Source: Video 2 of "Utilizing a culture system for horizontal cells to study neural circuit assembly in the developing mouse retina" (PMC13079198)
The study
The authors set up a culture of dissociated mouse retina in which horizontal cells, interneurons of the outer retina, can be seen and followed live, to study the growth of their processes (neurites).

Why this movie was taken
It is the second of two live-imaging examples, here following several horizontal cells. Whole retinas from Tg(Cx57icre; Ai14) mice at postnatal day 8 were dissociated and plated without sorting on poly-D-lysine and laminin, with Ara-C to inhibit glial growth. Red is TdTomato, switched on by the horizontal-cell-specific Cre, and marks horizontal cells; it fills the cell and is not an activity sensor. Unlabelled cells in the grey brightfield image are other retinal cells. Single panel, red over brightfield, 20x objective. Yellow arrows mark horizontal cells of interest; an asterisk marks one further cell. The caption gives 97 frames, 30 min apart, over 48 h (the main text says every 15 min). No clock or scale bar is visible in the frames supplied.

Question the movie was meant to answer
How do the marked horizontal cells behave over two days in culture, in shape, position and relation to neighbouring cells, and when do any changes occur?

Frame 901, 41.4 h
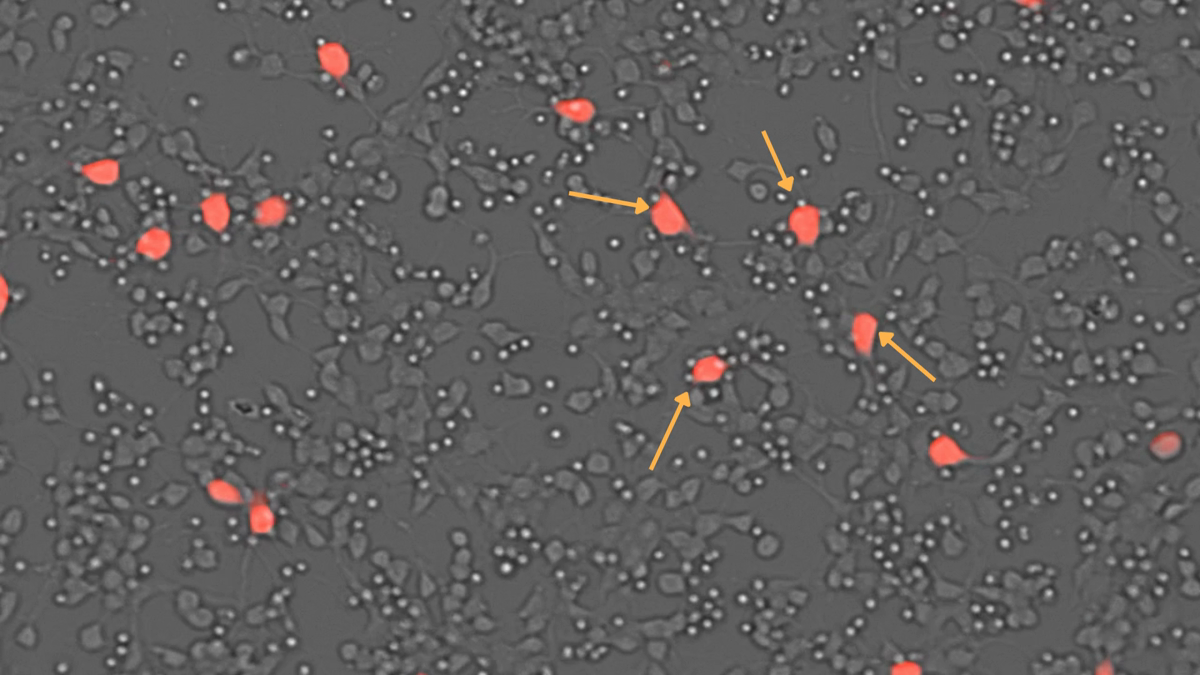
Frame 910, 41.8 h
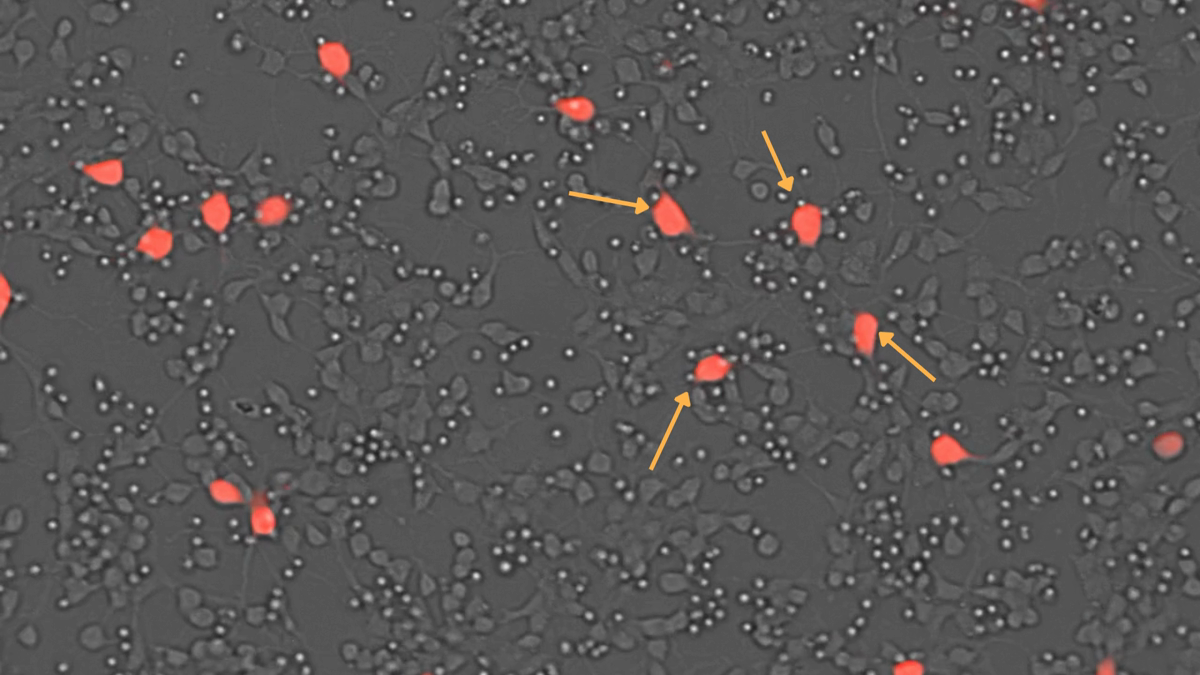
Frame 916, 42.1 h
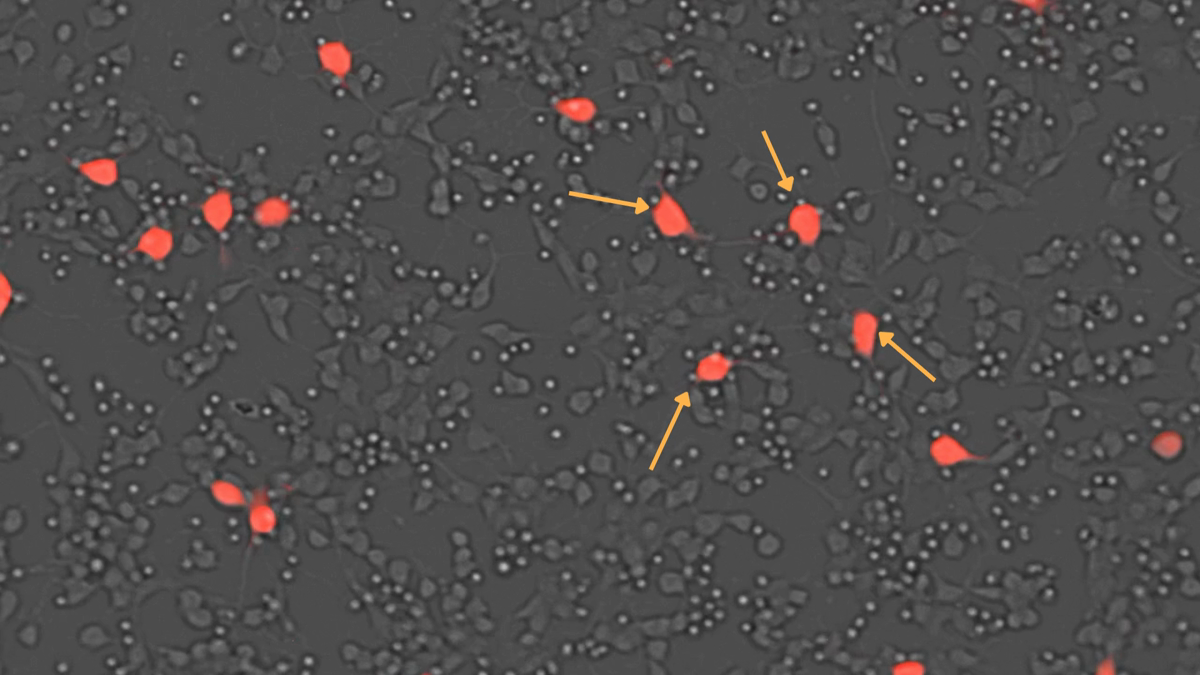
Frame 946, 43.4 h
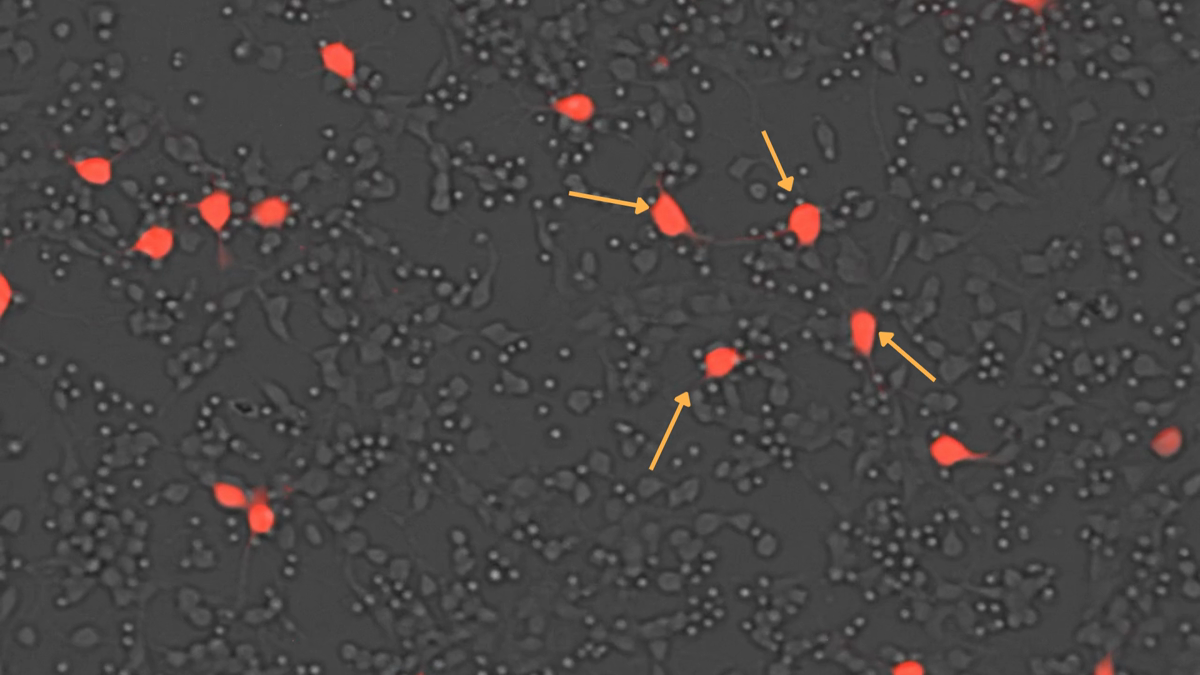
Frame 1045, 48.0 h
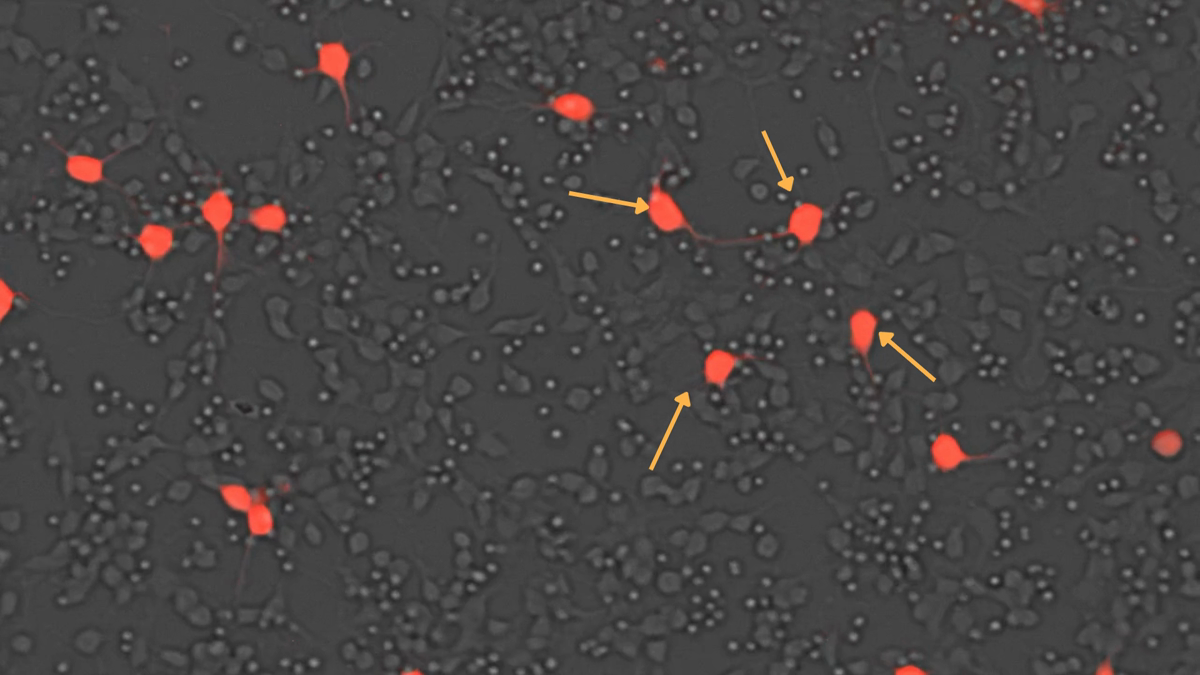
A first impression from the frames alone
TdTomato specks lie at or near the sites of three horizontal cells lost more than 10 h earlier. Seen: from about 41.4 h small faint TdTomato spots stand out at top centre, at the top right (clearest 45-47 h) and just beside the lower-left pair. By eye each lies at, or within about a soma width of, the last position of a lost horizontal cell, and they stay nearly fixed to 48 h. Inference: the label may not all vanish at death. A small residue could stay stuck to laminin or be taken up by a neighbour such as Müller glia or microglia, and become visible only when red contrast rises. If so, those cells died in place and did not float away. It also offers another reading of label that my notes assigned to a neurite near the lower-left pair. Established: TdTomato is a stable protein, and retinal glia can engulf dying neurons.

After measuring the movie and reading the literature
Some dead horizontal cells leave red remains
When labelled horizontal cells vanish from these retinal cultures, most (13 of 15 measured) lose nearly all their red protein within one imaging step, and at 5 of 16 loss sites, only two or three of them secure, a small red scrap is seen later.

First, what cannot be shown. These files hold no death dye, glial marker, autofluorescence channel or raw intensity, so death, the identity of the residue and its place inside or outside a neighbour are inferred.

What is seen is that labelled horizontal cells usually lose their red abruptly. In 13 of 15 measurable losses over two movies, red falls to 0-3.5% in one acquisition interval; two cells fade more slowly. Granular or refractile material is then seen at or near most sites, with neighbours in focus, though I did not score this blind. Death in place with spillage of soluble label is the best reading.

The first reader's specks are real. Late in the main movie the three brightest specks clear of living cells and the border lie 8, 9 and 16 px from lost-cell sites, and none of 5,000 random placements matched this. But five of eight main-movie loss sites have no speck, and most dimmer specks (8 of 11 at the lowest threshold are elsewhere) are not at loss sites.

The three differ in strength. At top centre, residue is present in the first acquisition after loss and persists. At lower left, it appears about 10 h later, inside debris 17 px from living cells. At top right, brief residue falls to zero, and a red arc appears much later amid haze and a growing neurite; this one is not secure.

The specks become conspicuous when the display changes at about 40.7 h. A dim living cell brightens about as much as the top-centre speck's maximum, though the speck's sum rises more, so the cause of the rise is open.

In Video 1, 2 of 8 losses leave late red. One does so at once. The other is clear only in the single-channel panels of Figure 2A, at 27-48 h. The statistical excess there is borderline, and a moving red object lies at no tracked loss site.

In all, 5 of 16 loss sites show late red, two or three securely. All five were lost after about 25 h, but brightness, display and post hoc choice confound that pattern.

The paper plots falling cell number and shows one residue uncommented. Remains of dying fluorescent neurons are known. This is a modest new instance and a caution: late specks near lost cells should not automatically be traced as neurites.

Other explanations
1. Display artefact only: the late ramp makes faint red conspicuous. It does not explain site specificity in the main movie (3 of 3 brightest specks), residue at frames 639 and 841, or the single-channel panels. About 5%.

2. Neurites of living cells: unlikely at top centre (78 px from the nearest large red object); possible at lower left (17 px from the pair); quite likely at top right (haze and an extending neurite). About 5%, 25% and 50%.

3. Uptake by Müller glia or microglia: untested. For: the lower-left speck reappears after a gap, and a red object in Video 1 moves among unlabelled cells, though that could be a weakly labelled horizontal cell. Against: Ara-C was used and the authors describe Müller glia as absent. About 25%.

4. Autofluorescence of dead material: many refractile bodies stay non-red, and 11 of 16 loss sites show no late red. Not tested with a second channel. About 10%.

5. Leaving focus or floating away, as the authors say of an asterisked cell: neighbours stay sharp and material remains at the spot in the cells viewed, but the material could be other cells' debris. About 10-15%.

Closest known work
Nearest opened: PMC4553390, zebrafish spinal neurons killed by laser; soma fluorescence disappears and microglia take up remnants within 20-30 min. Same: labelled remains after neuron death. Differs: organism, forced death, phagocyte labelled.

PMC13079198 (source, opened): same cells; counts fall and one residue is visible but unmentioned in Figure 2A.

PMC10820749 (opened by passages): Müller glia and microglia engulf apoptotic cells live in zebrafish retina. Differs: in vivo, death reporter, no long-lived neuron label.

PMC6224347 (opened by passages): dead cultured neurons keep small nuclei marked by H2B-GFP. Same: reporter can remain after death. Differs: nuclear label, end-point scoring.

Not opened (abstracts only): PMC6992786 and PMC9194531 (Müller phagocytosis), PMC5059468 (photoreceptor material transfer).

Left as new: only that spontaneous loss of cultured mouse horizontal cells can leave residual red label (5 of 16 sites, two or three secure). I found no paper saying so, in eight keyword searches.

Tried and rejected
Blend-mode test, to see whether red shows only above brightfield: R against G slope in somas was about 0.8-1.07 before the ramp, so simple maximum blending is not supported; it was 2.4-3.1 late, so red cannot be calibrated.

Normalising to bright somas: rejected, red saturates near 250-255; a dim cell was used instead. Its rise matches the speck's maximum but not its 28-fold rise in sum, so neither accumulation nor display alone is proved.

Residue at the other five main-movie sites: none above threshold. Brief traces at 377, 505 and 571 fall to zero within 3-6 acquisitions. A faint late signal 18 px from the frame-505 site (about 5 units) was not counted.

Edge object (442,672) was excluded as a cell entering at the border. Video 1 cell a lies at the border; its step measure failed (zero before and after), so abrupt-loss counts use 15 losses, not 16.

Engulfment as an explanation: could not be tested.

